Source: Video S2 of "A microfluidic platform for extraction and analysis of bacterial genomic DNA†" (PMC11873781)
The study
The authors build PDMS/glass microfluidic chips in which bacterial spheroplasts (cells with the wall removed by lysozyme) are trapped and lysed, so that their megabase-scale chromosomal DNA can be imaged and exposed to added reagents.

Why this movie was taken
It tests an early chip design with traps arranged in a 2D grid, during reagent addition by applied flow after lysis. The view shows fluorescence as red on a pale background, with faint trap outlines. The signal is most likely DNA stained with the intercalating dye Sytox Orange, the stain used elsewhere in the paper. The species is not stated for this movie; the paper mainly uses Bacillus subtilis, but also Escherichia coli. The flow direction, reagent, frame interval and scale are not given. The file has 601 frames; there is one panel and no printed clock.

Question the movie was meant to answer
How does extracted chromosomal DNA in this trap design behave over time when flow is applied?

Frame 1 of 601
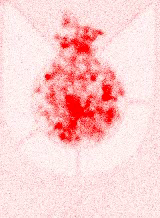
The trap holds bacterial chromosomes released from their cells: spheroplasts, stripped of their wall by lysozyme, burst on lysis, leaving megabase DNA free to swell out of its compact nucleoid form. A chromosome in a living cell is folded by supercoiling, bound proteins and macromolecular crowding. In other work, losing the envelope and crowders lets it expand several-fold into a loose, fluctuating coil, too large and entangled to leave easily through narrow slits. This trap seems to work that way, with a funnel and neck opening into a round chamber, and thin side channels that probably drain fluid while retaining DNA. The experiment asks whether the DNA stays put, deforms or escapes when flow brings in reagent.

Lysis appears already largely complete. The stain, probably Sytox Orange, reports a diffuse, patchy DNA mesh filling the chamber and continuing through the neck into the funnel, with no discrete round cells obvious. So much DNA suggests several chromosomes intermingled, though the frame cannot count them. Dense, saturated masses near the chamber's centre and edge, and in the neck, are probably incompletely decondensed nucleoids or DNA aggregates; unlysed remnants are possible. The side channels hold little stain, so no substantial leakage is evident. One frame cannot show flow or its direction.

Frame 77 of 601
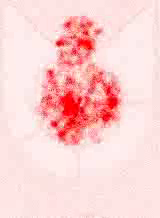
The released chromosomes stay trapped but remain mobile, behaving like an entangled polymer network confined by the chamber. Their dense masses shift and change shape while keeping roughly the same neighbours: the central mass loses the arm it sent sideways, and the elongated mass at the chamber edge ends up closer to the clump beneath it. For a while the mesh parts just below the neck, leaving a pale gap that later closes, as a loosely linked network can do.

One slow trend stands out. The funnel gains about a fifth more stain while the neck loses a similar amount, so DNA is probably spreading from the tight neck into the open funnel, where coils gain entropy. The other movements have no common direction, so thermal fluctuation and local relaxation probably dominate, although weak flow could contribute.

The dense masses persist, but the saturated core of the central one shrinks by roughly a sixth. Slow unfolding or bleaching could explain that. The side channels still show no substantial DNA leakage.

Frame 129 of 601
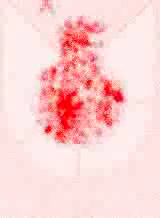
The trapped chromosomes keep rearranging inside the chamber without escaping, and their dense regions prove deformable rather than rigid. The central mass changes outline repeatedly and is now longer toward the chamber floor. The edge mass shifts outward against the wall near a side channel, and the clump below it separates and becomes looser. The dense regions have spread slightly apart, with paler mesh between them, as could happen if the network is relaxing its entanglements; DNA turning in and out of focus could look similar.

In the funnel, the tuft splays and regathers, then its dense material sits together at the neck entrance. This reversible motion suggests a flexible tether to the chamber DNA, not steady drag.

A separate stained fragment comes into view at the funnel's outer edge, probably DNA or lysis debris drifting in the fluid. It hints at slow flow or diffusion outside, but its brief path cannot set the flow direction. The side channels remain free of substantial stain.

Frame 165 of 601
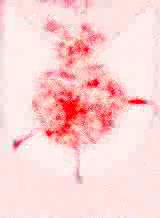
Directed flow now appears to drive the trapped chromosomes out through the side channels. The surge acts on DNA that was already in place: the edge mass first draws out into a thick strand resting at one channel mouth, while the rest of the network keeps rearranging. DNA then enters the lower side channel at one flank and, almost at once, the other two. The edge mass becomes a dense, elongated plug inside its channel, and the other two hold thin threads ending in denser heads. Squeezing a coiled polymer into a slit costs entropy, so entry this abrupt points to fluid drag rather than diffusion. The funnel loses nearly half its stain as its DNA shifts toward the chamber, and new stained material appears upstream, so flow probably runs from funnel to side channels.

The central mass stays in place, probably held by entanglement, its bulk or surface adhesion, so drag first takes loose strands and clumps near the outlets. The dense heads may be compact DNA leading the way, or strands recoiling where the flow widens.

The early suggestion that these channels retain DNA therefore holds only under weak flow.

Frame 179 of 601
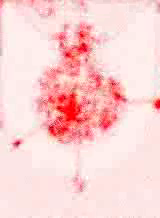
The drained DNA is now outside the trap but still appears tethered to it, so the flow seems to have come as a brief, unsteady surge. The dense plug clears its side channel, is swept along the outer passage one way, then the other, and returns to the outlet as a rounded clump. The heads at the other two outlets also shift outward and draw back, so fluid in the outer passage probably reversed before slackening; elastic recoil of the tethers may help.

Faint threads still span the channels, probably extended DNA joining coils on either side. Each coil gains entropy by staying outside the narrow channel, so a strand can stall this way once drag falls. The lower head later loosens beyond its outlet.

Inside, DNA forms a tapered strand into the outlet used by the plug, as expected under tension, while the central mass holds. The funnel DNA gathers toward the neck. Most DNA remains trapped, so the escape is partial.

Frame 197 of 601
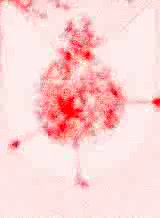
The trapped DNA has settled into a slack, tethered state: the surge is over, and the coils it pulled outside neither drift off nor slip back. All three stay close to their outlets, with faint threads still spanning the channels. Free DNA would probably have wandered away, so this persistence strengthens the case for tethering, although sticking at the outlets could also hold it. Each thread probably sits in a tug-of-war, with the coils at its two ends pulling about equally to recover entropy.

The lower coil keeps changing shape, ending smaller and to one side of its outlet, as expected of a loose, fluctuating end. Inside, the tapered strand first stays drawn toward the plug's outlet, then its dense part eases back, suggesting that tension is relaxing. The central mass changes outline but holds its place, and the neck clumps jostle without passing into the chamber. No further substantial escape is visible, so any remaining flow is probably too weak to drive it.

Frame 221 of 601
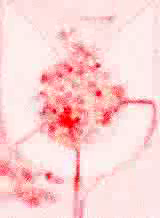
Renewed flow is now unravelling the trapped chromosomes through all three side channels, and the DNA responds elastically at first. A brief surge sweeps the outer coils downstream, but they soon return to their outlets. This reversibility strongly favours tethering over sticking, with thread recoil, backflow or both drawing them back.

After a slack pause, a second, stronger pull extends the tethers. The plug's coil is carried around the trap and drawn into a long, continuous thread, while dense DNA feeds into the lower channel and stretches beyond it. Drag grows with the length of exposed strand, so escape probably reinforces itself: each loop pulled out helps haul the next from the chamber. A megabase chromosome has over a millimetre of contour to pay out, though these threads may be bundles.

Inside, the mesh thins, neck clumps move into the chamber, and the central mass shifts toward the lower outlet but still holds. Stained DNA arriving alongside the trap probably comes from other traps. The earlier surge was therefore one of a series.

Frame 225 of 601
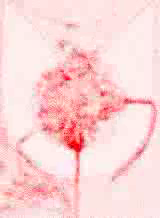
The sustained pull has now dislodged the central mass, the network's last firm holdout, and driven it to the lower outlet. It moves steadily toward the chamber floor, then becomes a wedge at the channel mouth, with a thread running on downstream. Such a compact body probably cannot enter the slit whole, so it must deform or pay out strands from its leading side. This mobility argues against firm surface adhesion, leaving entanglement and sheer bulk as likelier earlier restraints.

The network as a whole is being drawn toward the outlets. Funnel DNA moves closer to the neck, many small clumps blur into a more even mesh, and DNA beside the plug's outlet tapers into its channel. Denser DNA advances along that tether around the trap, suggesting continued feeding from the chamber; its faint far end is no longer visible, through breakage, recoil or compression. The third outlet's tether also extends along the outer passage, while the dense segment in the lower channel has passed downstream, leaving a paler strand.

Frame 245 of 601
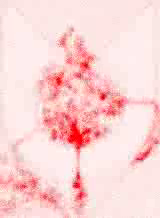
The pull slackens and the stretched chromosomes spring partly back, showing that the network is viscoelastic: some of its deformation is stored and returned, some is kept. The quickest changes come first. Dense DNA reappears in the neck and funnel, and a dense clump lies just beyond the lower outlet, swung to one side. Such a sideways swing suggests brief backflow in the outer passage, adding to elastic recoil.

Slower relaxation follows. The plug's tether shortens as its far end thickens into a coil, as expected when drag no longer holds a strand extended, and the lower strand settles as a thin thread with beadlike clumps. The third tether becomes fainter. In the chamber, the smooth mesh breaks up into separate clumps with paler gaps.

The central mass rounds up and rises slightly, losing its wedge shape, but does not return to the chamber centre. Its thread through the lower outlet, or new entanglements there, probably anchors it. The coils outside do not re-enter, so the escape is only partly reversible.

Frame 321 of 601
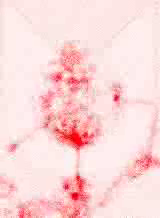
The trapped chromosomes are being sorted into groups according to the outlet that holds them, as another pull empties part of the chamber, which ends it with about a fifth less stain. During the pull, the plug's tether becomes dense and straight, and a pale gap opens between the neck DNA and the mass at the chamber floor. As it slackens, a bead still moves downstream beyond the lower outlet while the plug's tether springs back.

Slower changes follow. Mesh disappears from the side nearest the plug's outlet, leaving one small clump just inside it, probably the inner coil of a strand threaded through the slit. The central mass becomes a fan converging on the lower outlet, as expected if many strands feed toward one exit. Faint mesh along the opposite wall still links the groups.

Outside, a clumpy mass begins to grow beyond the lower outlet, and its clumps drift back toward that outlet. Pulled-out strands retracting and coiling would do this; a stained strand arriving from the side suggests that DNA from other traps also joins. The plug's coil instead creeps farther along the outer passage, and the third tether ends in a compact coil near its outlet.

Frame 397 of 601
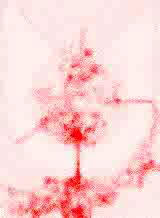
DNA keeps collecting beyond the lower outlet, and most of it probably does not come from this chamber. The clumpy mass grows through the quiet spell, spreading toward one side where further stained DNA joins it. Stain then fades almost everywhere at once and returns with the DNA arranged much as before. Neither escape nor bleaching would reverse like that, so defocus or altered exposure is likelier.

A new pull begins after the signal has recovered, overlapped by a second, shallower dip. All three tethers become denser and straighter, as expected under drag, and the small clump near the plug's outlet moves to its channel mouth, anchoring a taut thread. The third tether loses its compact end coil as it is drawn straight, then fades.

Over the whole interval the mass outside gains roughly four times the stain that the chamber loses, although saturation hides some loss from the central mass. Strands retracting after earlier pulls and DNA from other traps probably supply much of it, with some feeding from the thickened strand in the lower channel.

The central mass stays at that channel's inner mouth. Neck DNA remains, with a thin strand reaching toward the funnel, suggesting slack or weak backflow there.

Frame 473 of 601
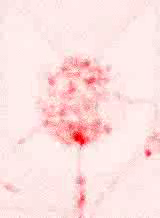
A stronger pull strips away the DNA outside the trap and draws the neck DNA into the chamber, yet the entangled remainder stays behind and springs back when the pull ends. The whole-field stain first dips and recovers with DNA in much the same places, an imaging effect, and the network stays slack for a while. The large mass beyond the lower outlet is then swept off within a few frames, losing about nine-tenths of its stain, while the chamber loses only about an eighth. Most of that mass was therefore loosely attached, snagged or from other traps.

The clump guarding the plug's outlet is drawn into its channel, emerges as a dense bead on the tether and is carried around the trap. It then snaps back close to its outlet before creeping downstream again, so its thread holds elastically. The other two tethers recoil at the same time, and the central mass, pulled into a wedge at the lower channel, rises and rounds up. Such simultaneous return suggests a sudden stop or brief reversal of flow.

Neck DNA spreads across the upper chamber, so the earlier sorting into groups was not permanent. A thin, beaded strand remains beyond the lower outlet.

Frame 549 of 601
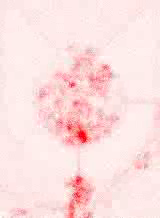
The pull has eased, and the remaining chromosomes relax into a swollen, still-entangled network, with no dense DNA seen leaving through the channels. Neck DNA, drawn into the chamber earlier, creeps back up as a loose tuft and stays there, while the chamber mesh spreads toward the walls and its clumps and gaps keep changing. Once drag falls, coils regain entropy by expanding into free space; this slow return probably reflects such relaxation, though weak backflow could help.

Outside, the thin beaded strand below the lower outlet broadens into a clumpy mass. Its clumps drift back toward the outlet, as expected if a strand stretched far downstream is retracting and coiling up, although DNA arriving from other traps may add to it. The bead on the plug's tether instead creeps a little farther along the outer passage and becomes paler and looser, so it is probably still held. The third tether's end clump fades early, through detachment, unravelling or loss of focus.

The central mass keeps its place at the lower outlet, too bulky to pass whole, but its dense core goes on shrinking. Slow unfolding, shedding of strands and bleaching could all contribute.

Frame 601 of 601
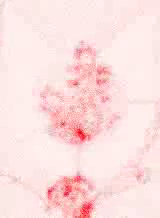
The remaining chromosomes stay slack and entangled to the end, while DNA just beyond the lower outlet swells into a broad, rounded mass of clumps. The swelling is gradual, its clumps still drift toward the outlet, and the strand through that channel stays thin, with no dense DNA seen passing along it. Retraction and coiling of extended strands therefore fits better than a new pull from the chamber. Faint strands from both flanks converge on the mass, so tethers from the other outlets or DNA from other traps may be tangled into it.

Inside, the mesh keeps rearranging and thins near the upper wall opposite the plug's outlet, while the neck tuft stays extended toward the funnel. The chamber still loses about a seventh of its stain, through bleaching or slow feeding along the thin strands. The central mass changes outline and pales but remains at the lower outlet. The bead on the plug's tether slips downstream, draws partly back and keeps a thread in its channel, so it is probably still held.

Overall, this movie shows retention in weak flow but stepwise unravelling through the outlets during surges. Entanglement and sheer bulk probably hold the remainder, making the trap a leaky restraint for long reagent exchanges.

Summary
Chromosomes released from lysed spheroplasts behave here as an entangled, viscoelastic polymer network, held by confinement, bulk and entanglement. From frame 1 to about 160, the DNA fills chamber, neck and funnel and rearranges without substantial escape, so thermal motion and local relaxation probably dominate. At 163–165, DNA enters all three side channels almost together, best explained by drag from a flow surge. The coils then stall outside on thin tethers (179–197), probably because both ends gain entropy by staying out of the slit, and they survive another brief surge near 201. A stronger pull at 217–227 stretches the tethers around the trap and drives the central mass to the lower outlet, where it stays to the end. Strands partly recoil afterwards (229–245), but escaped coils do not re-enter. Further pulls (about 257–265, 351–361 and 437–447) thin and redistribute the network, with recoil after each. Between pulls (about 285–400 and 473–601), clumped DNA collects beyond the lower outlet and drifts back toward it; the pull at 437–447 sweeps the first such mass away.

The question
The movie answers this partly. Extracted DNA stays in this trap when flow appears weak (to about frame 160), but surges draw it stepwise through the side channels (165, 217–227, 257–265, 439–447). Deformation is partly elastic and recovers when pulling eases (229–245, 449), whereas escape is largely irreversible. A dense mass and some mesh remain at frame 601, so the trap holds DNA incompletely and would be unreliable for long reagent exchanges. A related chip instead uses thin capillaries of high hydraulic resistance, so that reagents reach the DNA mainly by diffusion (PMC12618494). Flow is inferred from the DNA's own motion, and its speed, timing and reagent are unknown. Chamber stain already falls by about a tenth before any escape, so fading mixes with loss; saturation, brief whole-field dips (341–347, 355–359, 401–411), compression and DNA from other traps also prevent measuring the fraction lost. One trap cannot show how typical this is, although traps of the same type in a companion lysis movie likewise hold most of their DNA while a thread is drawn from one outlet.

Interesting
1. The central mass persists through repeated pulling, but its dense core shrinks steadily, even before flow begins (frames 1–155, 245, 601). In a companion lysis movie, dense cores also shrink as mesh spreads, without any fall in total stain, so slow unfolding is plausible here alongside bleaching and shed strands. Condensin clusters maintain dense blobs on transplanted E. coli chromosomes (PMC12618494), so residual proteins could hold this core; an aggregate or unlysed remnant remains possible. Protease or high salt, with labelled nucleoid proteins and a membrane dye, could distinguish these.

2. Escaped coils stay tethered and recoil (171, 203, 229, 449). Single chromosomes may straddle a slit, with entropy pulling at both ends. I am fairly confident of tethering, less so that each thread is one molecule. Loading one chromosome per trap, adding tracer beads to measure flow, and cutting threads with a restriction enzyme would test this.

3. DNA beyond the lower outlet grows twice in slack periods (285–339, 473–601), gaining more stain than the chamber loses while its clumps move toward the outlet. Pulled-out strands are probably retracting and coiling, but strands joining from the sides suggest that DNA from other traps also snags there. Staining neighbouring traps with different dyes, or stopping flow abruptly while viewing farther downstream, would separate these.

